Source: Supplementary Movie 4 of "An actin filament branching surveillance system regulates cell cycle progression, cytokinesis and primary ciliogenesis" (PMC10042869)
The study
The authors work on OFD1, a protein found at centrioles and at the small granules around them called centriolar satellites, in cultured human cells. They test how OFD1 relates to the actin network around the centrosome, and how it behaves when actin branching is blocked with the drug CK-666.

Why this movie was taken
It belongs to a set of live recordings of centrosomal OFD1 made to examine its physical behaviour with and without the drug. This one is a control: living hTERT-RPE1 cells (non-transformed human cell line) carrying doxycycline-inducible EGFP-OFD1, given 0.1 ng/mL doxycycline to switch on expression and DMSO (the drug solvent, no CK-666) for 72 hours. Green is EGFP-OFD1; nothing else is labelled. It is a single, highly magnified panel. White arrowheads were added by the authors to point out spots. The printed clock runs from 0 to 90 s over 181 frames, so about 0.5 s per frame. Scale bar 500 nm.

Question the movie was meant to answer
How do the EGFP-OFD1 spots near the centrosome behave over time in a control cell, and do their number, shape, brightness or position change?

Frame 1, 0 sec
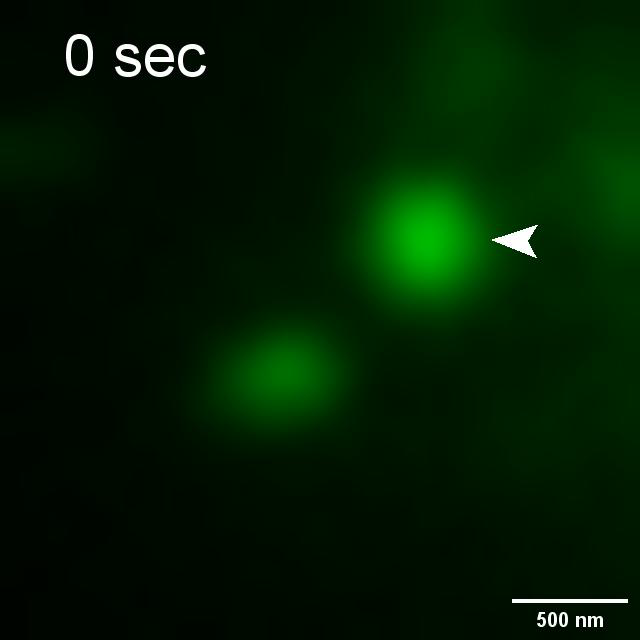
OFD1 works in two places: at the distal ends of centrioles, where in other studies it limits centriole length and supports ciliogenesis, and in centriolar satellites, the PCM1-scaffolded granules that move along microtubules and deliver proteins to the centrosome. Branched actin, nucleated by the Arp2/3 complex, also surrounds the centrosome and could confine or organise these assemblies. CK-666 blocks Arp2/3; this cell received only DMSO, so it shows how OFD1 assemblies behave with actin branching intact. Granules that act like liquid condensates might fuse, split, round up or exchange material within seconds, whereas anchored, solid-like structures should hold their shape and place.

At the start, EGFP-OFD1 is concentrated in two separate assemblies about 0.9 µm apart. The one marked by the authors is nearly round and holds more EGFP-OFD1; its neighbour is dimmer and slightly elongated, perhaps because it lies at another focal depth or contains two unresolved units. Weaker, diffuse signal beyond the marked assembly is probably out-of-focus satellites or soluble protein. The spacing would suit two centrioles, but also a centriole and a satellite, or two satellites, and without a second marker I cannot tell. Both are only modestly larger than the diffraction limit, so their apparent roundness says little about their material state yet.

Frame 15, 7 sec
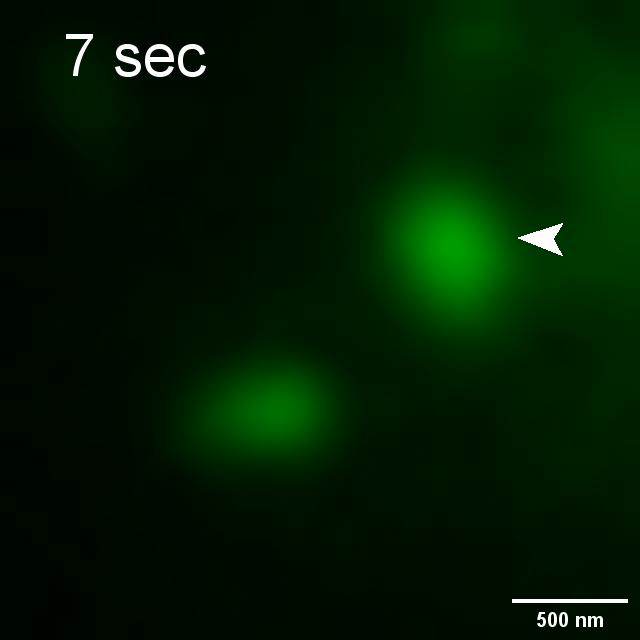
The two OFD1 assemblies keep their identities but move apart. Their centres go from about 0.85 to 1.05 µm over 7 s, fairly gradually, with the dimmer one moving most. Because their spacing changes, whole-cell or stage drift cannot explain all of it; each assembly has some freedom of its own. Loosely tethered centrioles or satellites pushed and pulled by microtubules and actin could move this way, though part of the change may be a tilt of the pair relative to the focal plane.

The marked assembly lengthens from nearly round to oval within the first second or two and stays so, while its peak fades modestly. Its long axis lies roughly across the line joining the pair, so a pull between the two is unlikely to be stretching it. A deformable condensate could do this, but so could a rotating rigid body or two unresolved units. The neighbour keeps its brightness, which argues against bleaching alone. Neither assembly visibly splits or fuses.

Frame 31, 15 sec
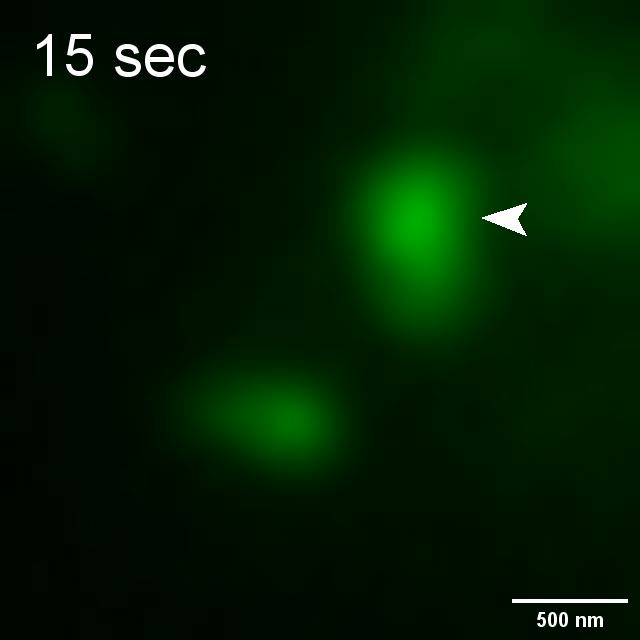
Both OFD1 assemblies now look like composites of two unequal parts. By 12–13 s the dimmer one shows two lobes whose long axis has swung round, with peaks roughly 0.35 µm apart, but they close up again by 15 s. The marked one becomes pear-shaped at 13 s, and by 15 s it has a bright head and a fainter lobe. This strengthens the earlier idea of unresolved units, such as a centriole with an attached satellite or two touching satellites. A soft condensate starting to neck would look similar, but neither assembly completes a split.

The pair stops separating: its spacing holds near 1 µm while its axis turns by about 15°, mostly before 12 s. Both then shift together by about 0.15 µm, which suggests movement of the whole centrosome region, or stage drift. The marked peak recovers brightness, so its earlier fading was probably a focus or orientation change rather than OFD1 loss.

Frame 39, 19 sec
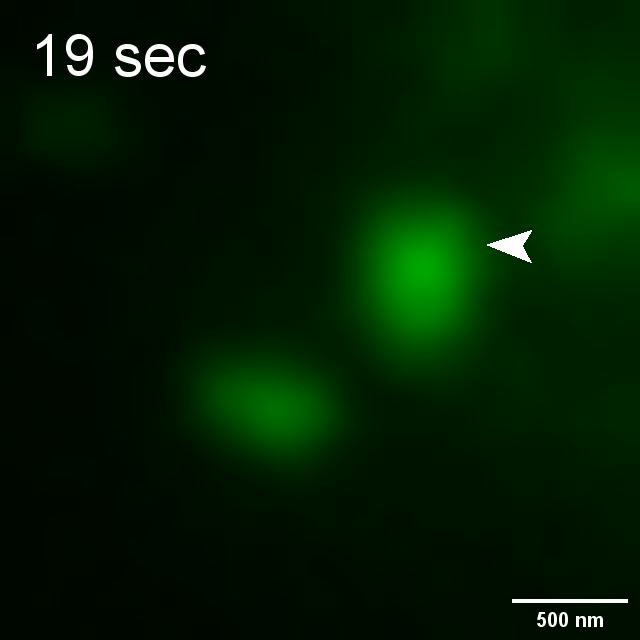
The two OFD1 assemblies draw back together, so their earlier separation was reversible and probably reflects loosely tethered bodies moving within limits rather than lasting separation. Their spacing falls from about 1 µm to nearly its starting value, unevenly: it reaches about 0.87 µm by 17 s, widens again to about 0.95 µm at 18 s, and closes once more by 19 s. The dimmer assembly makes the first approach, jumping roughly 0.27 µm in the first 1.5 s, but then slips almost all the way back. Its long axis swings about 30° and returns, as expected of an elongated body pivoting on an attachment. A brief motor pull or cytoskeletal jostling could cause this.

The marked assembly moves about 0.2 µm more gradually toward its neighbour and supplies most of the approach that remains at 19 s, while a faint spot farther away barely shifts, so stage drift is an unlikely explanation. Its fainter lobe persists to 18 s, then blends into a more even oval by 19 s. That may be two units overlapping in projection or a soft body relaxing; fusion is not established. Peak brightness stays similar, giving no sign of substantial OFD1 loss.

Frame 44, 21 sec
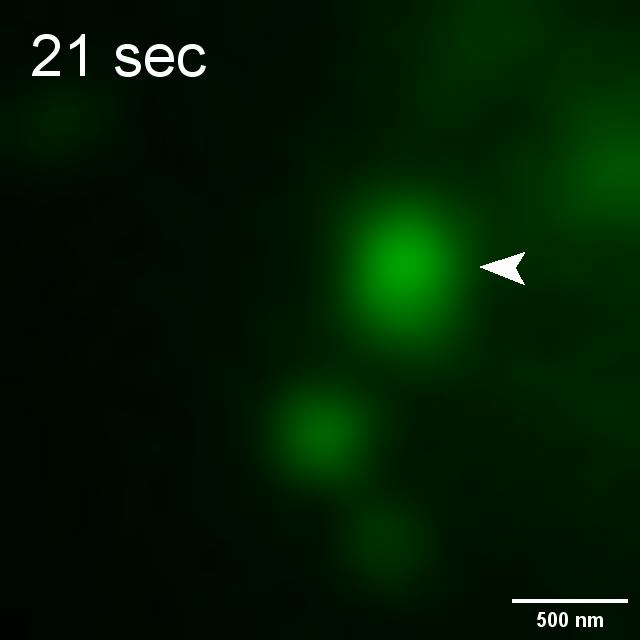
The dimmer OFD1 assembly now divides into two unequal bodies, the first visible separation in this control cell. Until about 20 s its long axis swings round quickly and the assembly briefly looks compact, as if its fainter lobe were pivoting about the brighter one. A shoulder then appears on its flank, and within half a second it is a faint lobe on the side away from the marked assembly, still joined by a bridge. The lobe swings round its parent at about 0.4 µm before it leaves; by 21 s it sits roughly 0.53 µm away with a clear gap, having moved outward at about 0.3 µm/s, slow enough for motor transport but also possible by diffusion or recoil.

The remaining body is rounder and slightly dimmer, as expected if it gave up OFD1. The pivoting and the bridge make a passing satellite coming into focus less likely. Fission of a soft condensate fits, but the release of a satellite that was already docked fits the swing and the earlier two-lobed shape more simply.

The marked assembly stays whole and similarly bright, rounding slightly, so the split is local.

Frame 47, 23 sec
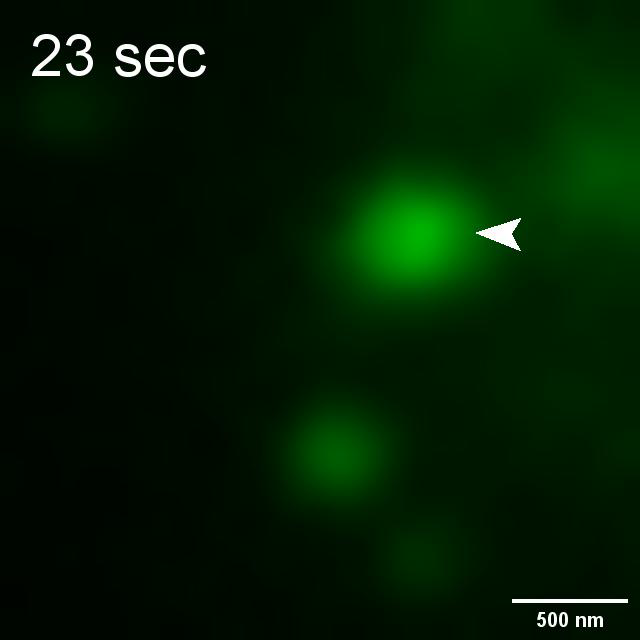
The marked OFD1 assembly turns its long axis by roughly 70–80° in about 1–1.5 s, passing through an oblique orientation and ending about 60° off the line to its neighbour. This stepwise swing, with elongation and peak brightness largely kept, fits an elongated body or a pair of attached units pivoting on a tether. A droplet that relaxed and was pulled out along a new axis remains possible, since the blurred outline hides any internal joint.

The marked assembly and its neighbour again move in opposite directions, widening their gap from about 0.8 to 1 µm, so they probably feel separate local forces, whether from motors, actin or thermal jostling. The released body stays detached and dim without rejoining, so the split has lasted about 1.5 s so far. It drifts about 0.18 µm, but its distance from the parent grows only slightly, to about 0.56 µm. This slowing argues against sustained motor-driven export and suggests confinement or slow diffusion nearby.

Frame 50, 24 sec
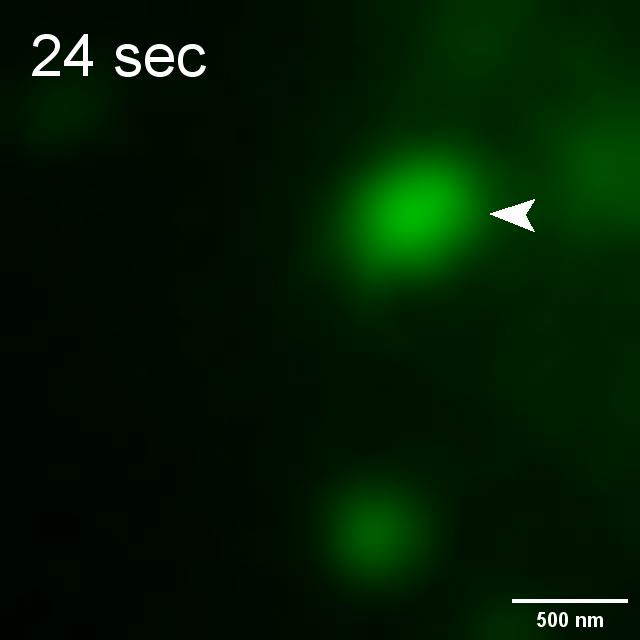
The neighbouring OFD1 assembly and the body it released now travel together away from the marked assembly, as if carried by a shared track, tether or local flow. The released body starts first; about half a second later both move at roughly 0.3–0.4 µm/s in similar directions. The released body keeps its lead, about 0.7 µm from its parent and still unjoined, and by 24 s it is crossing the edge of the recorded field. The gap between the marked assembly and its neighbour widens from about 1.0 to 1.4 µm, while faint signals elsewhere barely move, so stage drift is unlikely. This coordinated run weakens my earlier argument against motor transport, though 1.5 s cannot exclude cytoskeletal flow or chance motion. Such mobility suits satellites, but a loosely linked centriole carrying one remains possible.

The marked assembly shifts only about 0.1 µm, keeps its brightness and tilts to an oblique axis. By 24 s it has a faint tail on the side facing its neighbour, perhaps a second attached unit or a soft body being drawn out. The tail has not detached, and appears too briefly to call budding.

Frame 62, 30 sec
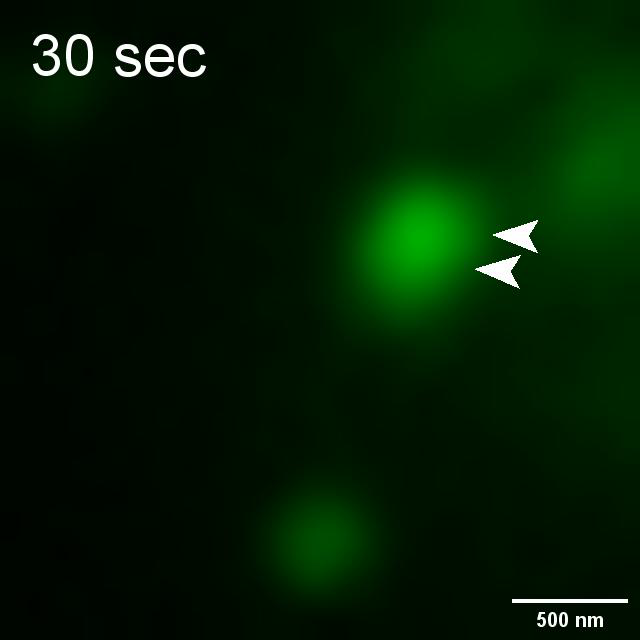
The marked OFD1 assembly pivots and may be starting to separate into two units, but it has not split. Its faint tail toward the neighbour shortens at 25 s, returns at 26 s, and merges into a rounder outline at 27 s. From 28 s it lengthens only slightly and briefly, and by 30 s it is compact again while its long axis has swung some 20–25° nearer to the line to the neighbour. The authors mark two positions from 28 s, about 170 nm apart by 30 s, yet the signal has no gap or second peak and the body as a whole is no longer than before. Tethered units pivoting about each other fit best; a soft condensate changing shape is also possible. Peak brightness is largely kept, so little OFD1 seems to have left.

The neighbour's run away from the marked assembly does not continue: it returns until 26 s, then jumps back about 0.4 µm within half a second, to 1.5 µm, and settles at about 1.35–1.45 µm. These reversals weaken the case for sustained motor transport and favour jostling within a loose tether or brief opposing pulls. The released body leaves the recorded field by 25 s, so its fate is unknown.

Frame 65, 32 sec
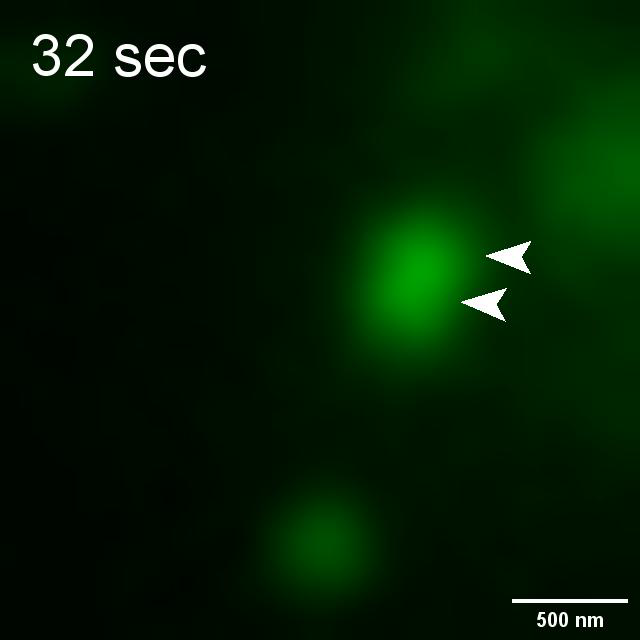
The marked OFD1 assembly begins to lengthen along an axis close to the line toward its neighbour, so its two probable units seem to be drawing apart while still joined. The authors' paired marks go from about 170 to 230 nm apart in small steps, but the OFD1 body itself keeps its length until the last half second. In that step the bright core stretches into a longer ridge and its peak dims slightly, as expected if similar OFD1 is spread over a greater length. No gap or second peak appears, and 230 nm is about the resolution limit, so the units could be touching, bridged by a neck, or already separate. A rigid pair tilting into the focal plane would also look longer.

The whole assembly moves about 0.16 µm toward its neighbour, which stays almost still, narrowing their spacing to about 1.22 µm. This motion is therefore local, perhaps from a motor pull or a slackening tether. The neighbour stays compact and shows no new division.

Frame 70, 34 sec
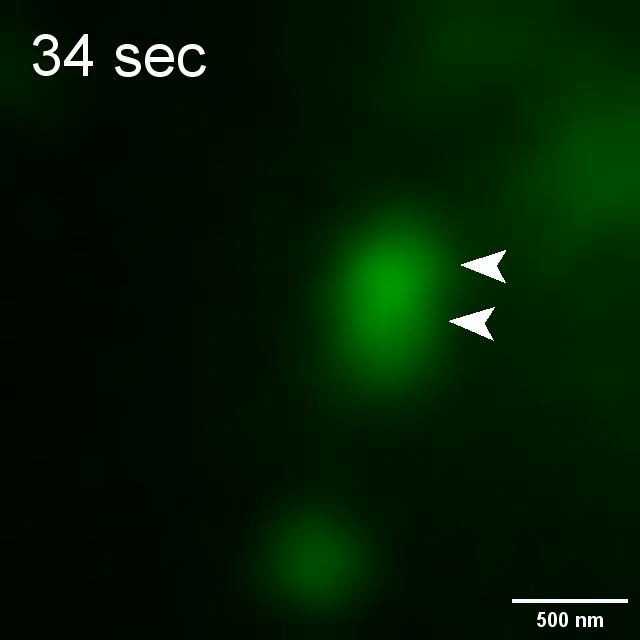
The marked OFD1 assembly keeps lengthening but does not come apart, so its two probable units are still joined or unresolved. Its body grows steadily from about 0.57 to 0.62 µm. The authors' marks widen from about 230 to 290 nm by the first 34 s reading and then read about 250 nm half a second later, but the OFD1 signal does not shorten with them, so that step is probably mark placement and not recoil. Gradual lengthening suits two units parting on a flexible link, a soft body being drawn out, or a pair tilting into the focal plane.

The assembly becomes lopsided, with a brighter head and a dimmer end toward its neighbour, and its peak dims only slightly. This supports unequal OFD1 content, much like the pear shape at 15 s, but there is still no gap or narrow neck. Its axis turns roughly 10°, almost into line with the neighbour.

Both assemblies shift in broadly the same direction during the last second, and their spacing stays near 1.2 µm. This may be movement of the whole centrosome region or drift, so it gives no evidence that the neighbour is pulling. The neighbour remains compact.

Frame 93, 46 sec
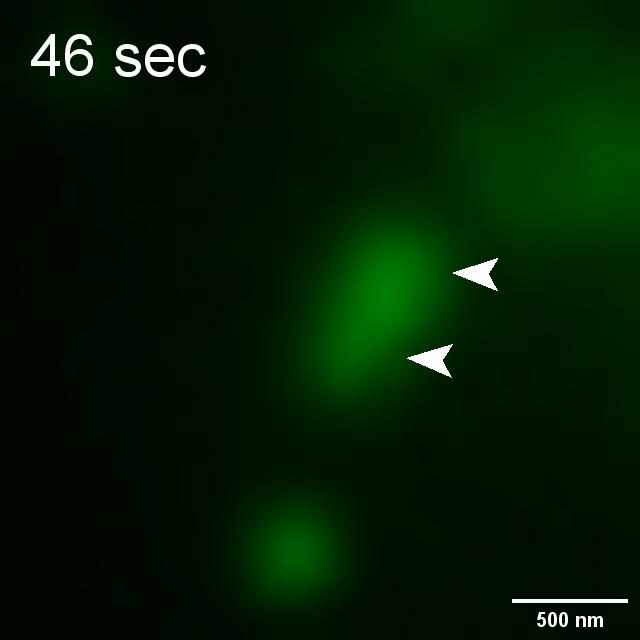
The marked OFD1 assembly stretches much further, but its two probable units stay joined by continuous signal. They part unevenly: the body reaches about 0.66 µm with a dimmer tail at 37–38 s, draws back into a compact oval of about 0.6 µm at 39–41 s, then extends and swings outward to about 0.75 µm by 46 s. The authors' marks rise from about 240 nm at 36 s to about 370 nm at 41 s, when the body is compact, and peak near 475 nm at 44 s before easing to about 420 nm, so they follow the stretching only loosely. Such reversals suit a flexible link between unequal units, perhaps docked satellites or a centriole carrying one; a soft condensate stretching and recoiling would look similar.

By 44–46 s the bright head has dimmed while the extended end holds clear signal, and the OFD1 summed over the whole assembly has not fallen, so the protein is spread along a longer body and not lost or bleached. The neighbour stays compact, dims slightly near 44 s and recovers. It is mostly about 1.2 µm away, briefly 1.3 µm at 43 s, so the stretching is local. The long axis now points slightly past it, further weakening the idea that the neighbour pulls.

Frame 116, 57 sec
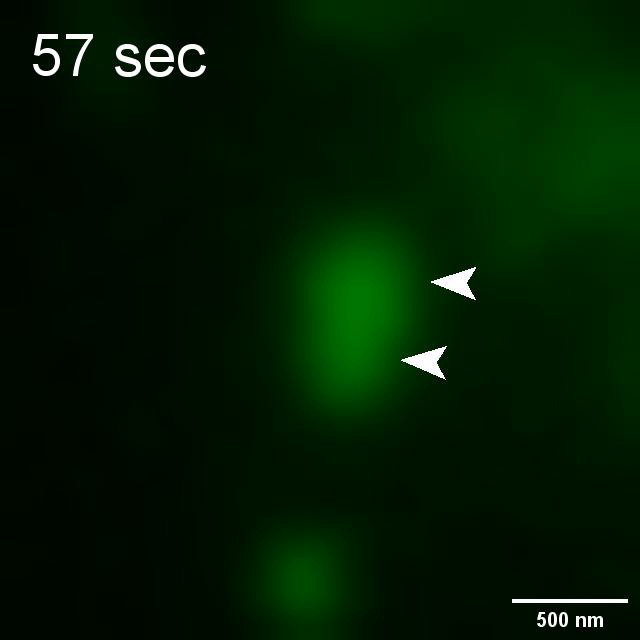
The marked OFD1 assembly stops lengthening and settles as a joined pair of probable units, so the split it seemed to be heading for has stalled. The authors' marks stay about 360–425 nm apart and the body stays near 0.75 µm long, while the axis swings by roughly 25° by 49–50 s, comes most of the way back by 52–56 s, and turns again. From about 49 s a slight waist sets off the two ends. The dimmer end holds roughly four-fifths as much OFD1 as the head, and at 55 s two bright lobes show with a shallow dip between them, the best evidence yet for two units, but by 57 s they blend again. A flexible link between docked satellites, or a centriole and a satellite, would hold such a distance; a viscous condensate neck remains possible.

The neighbour moves about 0.25 µm away, most of it within the first second, and later returns, again favouring loose confinement. It also dims, probably from defocus, since the marked pair keeps its summed signal and general bleaching would have lowered both.

A faint OFD1 spot sharpens about 0.65 µm from the head at 52 s, then blurs by 55 s, probably a satellite passing through focus. It does not visibly dock.

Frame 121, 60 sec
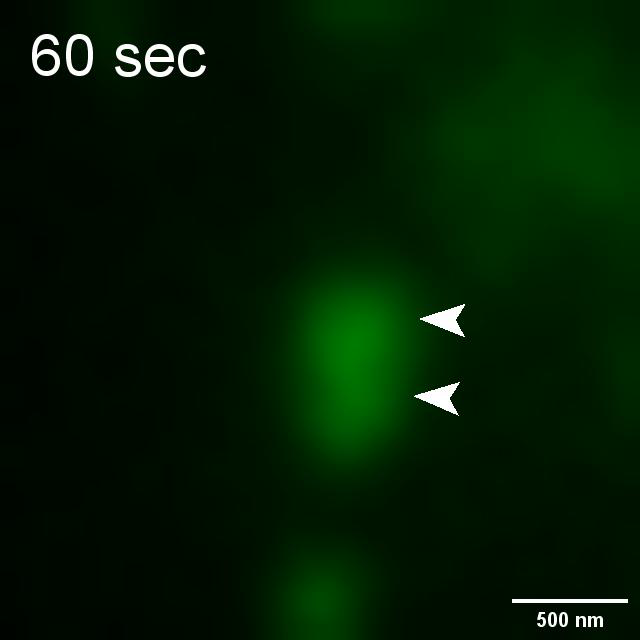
The marked OFD1 assembly holds together as a joined pair of probable units and pivots rather than continuing to divide. The authors' marks fluctuate between about 330 and 380 nm without a trend, and continuous OFD1 signal still bridges them. The long axis turns roughly 15° within the first half second and then largely keeps its direction, as expected of linked units swinging on a loose attachment. A slight waist shows at 58 s and again at 60 s, when the end toward the neighbour looks dimmer and narrower than the head. This is compatible with docked satellites of unequal OFD1 content, or a centriole carrying one, but a viscous condensate neck is not excluded.

From 59 to 60 s the pair moves about 0.15 µm toward its neighbour, which shifts about half as far in a similar direction, narrowing their spacing to about 1.0 µm. Fainter signal beyond them barely shifts, so simple stage drift is unlikely; probably the centrosome region moves, with some local slack.

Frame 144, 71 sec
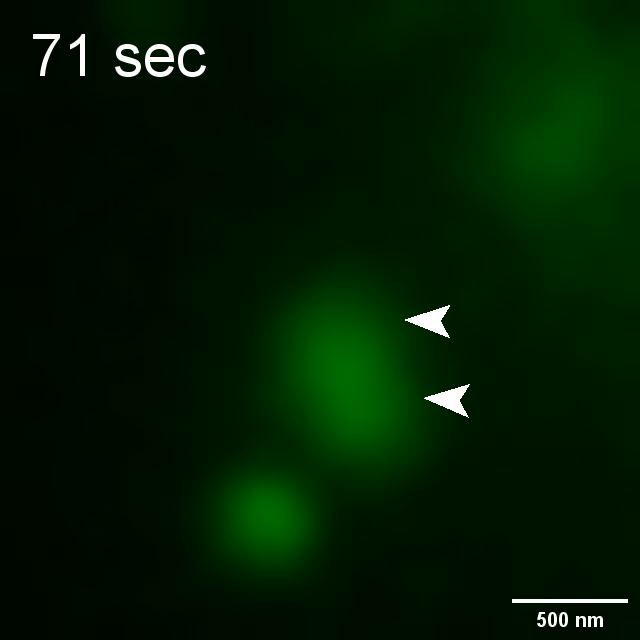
The neighbouring OFD1 assembly comes back toward the marked pair but does not fuse with it. After barely moving or receding slightly until 62 s, it travels roughly 0.55 µm inward by 66 s while the pair stays almost still, then stops, leaving about 0.7–0.8 µm between centres. The approach averages about 0.15 µm/s but is uneven, with one step of about 0.25 µm in half a second near 65 s. A brief motor-driven run or cytoskeletal push could do this, but reeling in on a loose tether or confined diffusion also fits. A dim gap persists for about 5 s after arrival, so proximity alone does not produce visible coalescence.

The neighbour also becomes brighter, compact and round as it arrives. Bleaching cannot explain its earlier dimming, which was therefore mainly defocus.

The marked pair stays bridged. The authors' marks dip from about 330 to 265 nm at 63–64 s and return to about 350 nm, but the two lobes of OFD1 signal stay about 0.35 µm apart throughout, so the pair itself probably does not contract. By 71 s its axis has pivoted some 20°, swinging the near end away from the neighbour. Its peak dims moderately, while its summed OFD1 changes by less than about 10%, so a small focus change or spreading is more likely than loss.

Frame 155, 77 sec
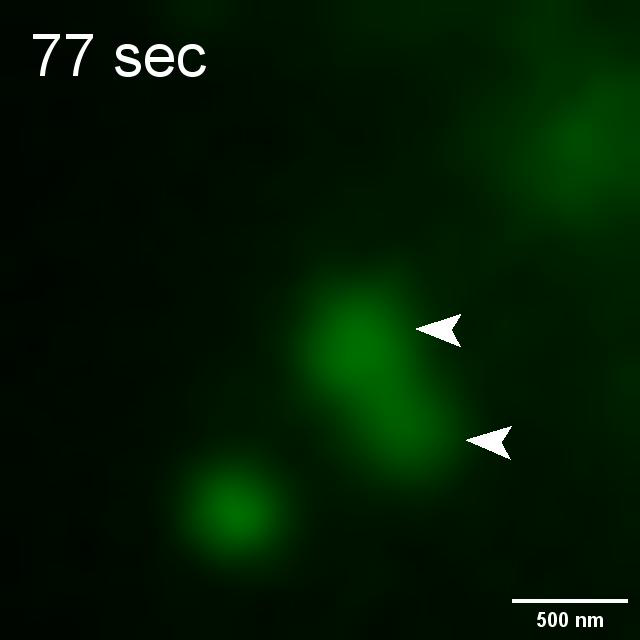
The marked OFD1 assembly starts stretching again, so the stall at 57 s was a pause rather than a settled end point. The two lobes of OFD1 signal move from about 0.32 to 0.43 µm apart; the authors' marks widen more, from about 350 to 460 nm by 74 s and about 525 nm by 77 s, their widest yet. At first the body is one continuous ridge. From 75 s a shallow waist sets off a brighter head from a dimmer end, strengthening the case for two unequal units, but OFD1 signal still bridges them. The axis tilts to oblique by 74 s, steepens by 76 s, then tilts back, as linked units pivoting on a flexible joint would. A viscous condensate thinning into a neck remains possible, and less tilt to the focal plane could exaggerate the lengthening.

The pair first shifts toward the neighbour, bringing their centres within about 0.6 µm at 74 s, the closest so far, and then draws away again as the neighbour, still compact and round, retreats about 0.14 µm. By 77 s they are roughly 0.85 µm apart. This close pass ends without visible fusion, and because the near end lengthens mainly past the neighbour rather than toward it, the neighbour is unlikely to be pulling the pair apart.

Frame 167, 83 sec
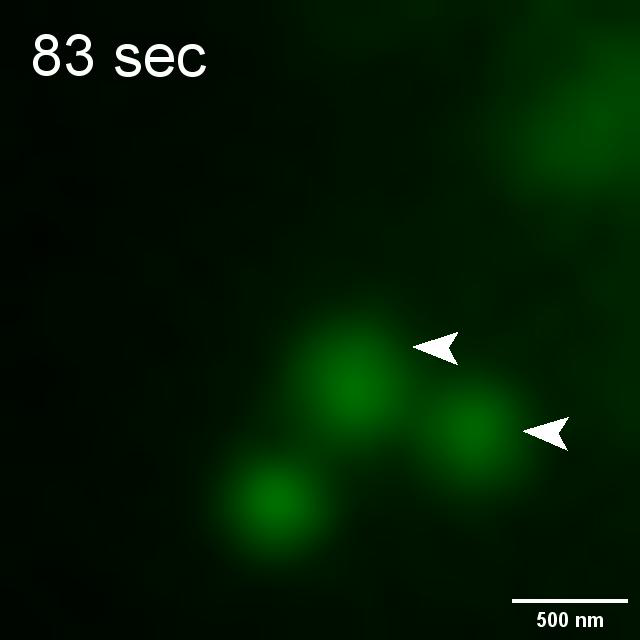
The marked OFD1 assembly finally resolves into two separate bodies, the outcome it had approached and retreated from since about 30 s. Its centres stay roughly 430–450 nm apart until 78 s, when the waist deepens. Two peaks are clear by 79–80 s, and a dim gap opens between them at 81–83 s as they reach about 570 nm. The signal left in the gap is no more than two blurred round bodies at this distance would give, so no bridge is needed, although a thin link cannot be excluded. The same blur would hide a gap when the bodies were closer, so they may have been distinct earlier.

The smaller body does most of the moving, at only about 0.05 µm/s, while the joining axis swings about 40°. That is slow for a motor run and suits a flexible link slipping or weakening. The larger body holds about 60% of the OFD1, and the two together still carry about as much as the single spot did at the start, so the protein is shared out rather than lost. Their rounded shapes fit a condensate relaxing after its neck breaks, but two docked satellites parting would look the same at this resolution.

The neighbour drifts inward by about 0.18 µm, and its centre is now about 0.6 µm from the larger body, without visible fusion.

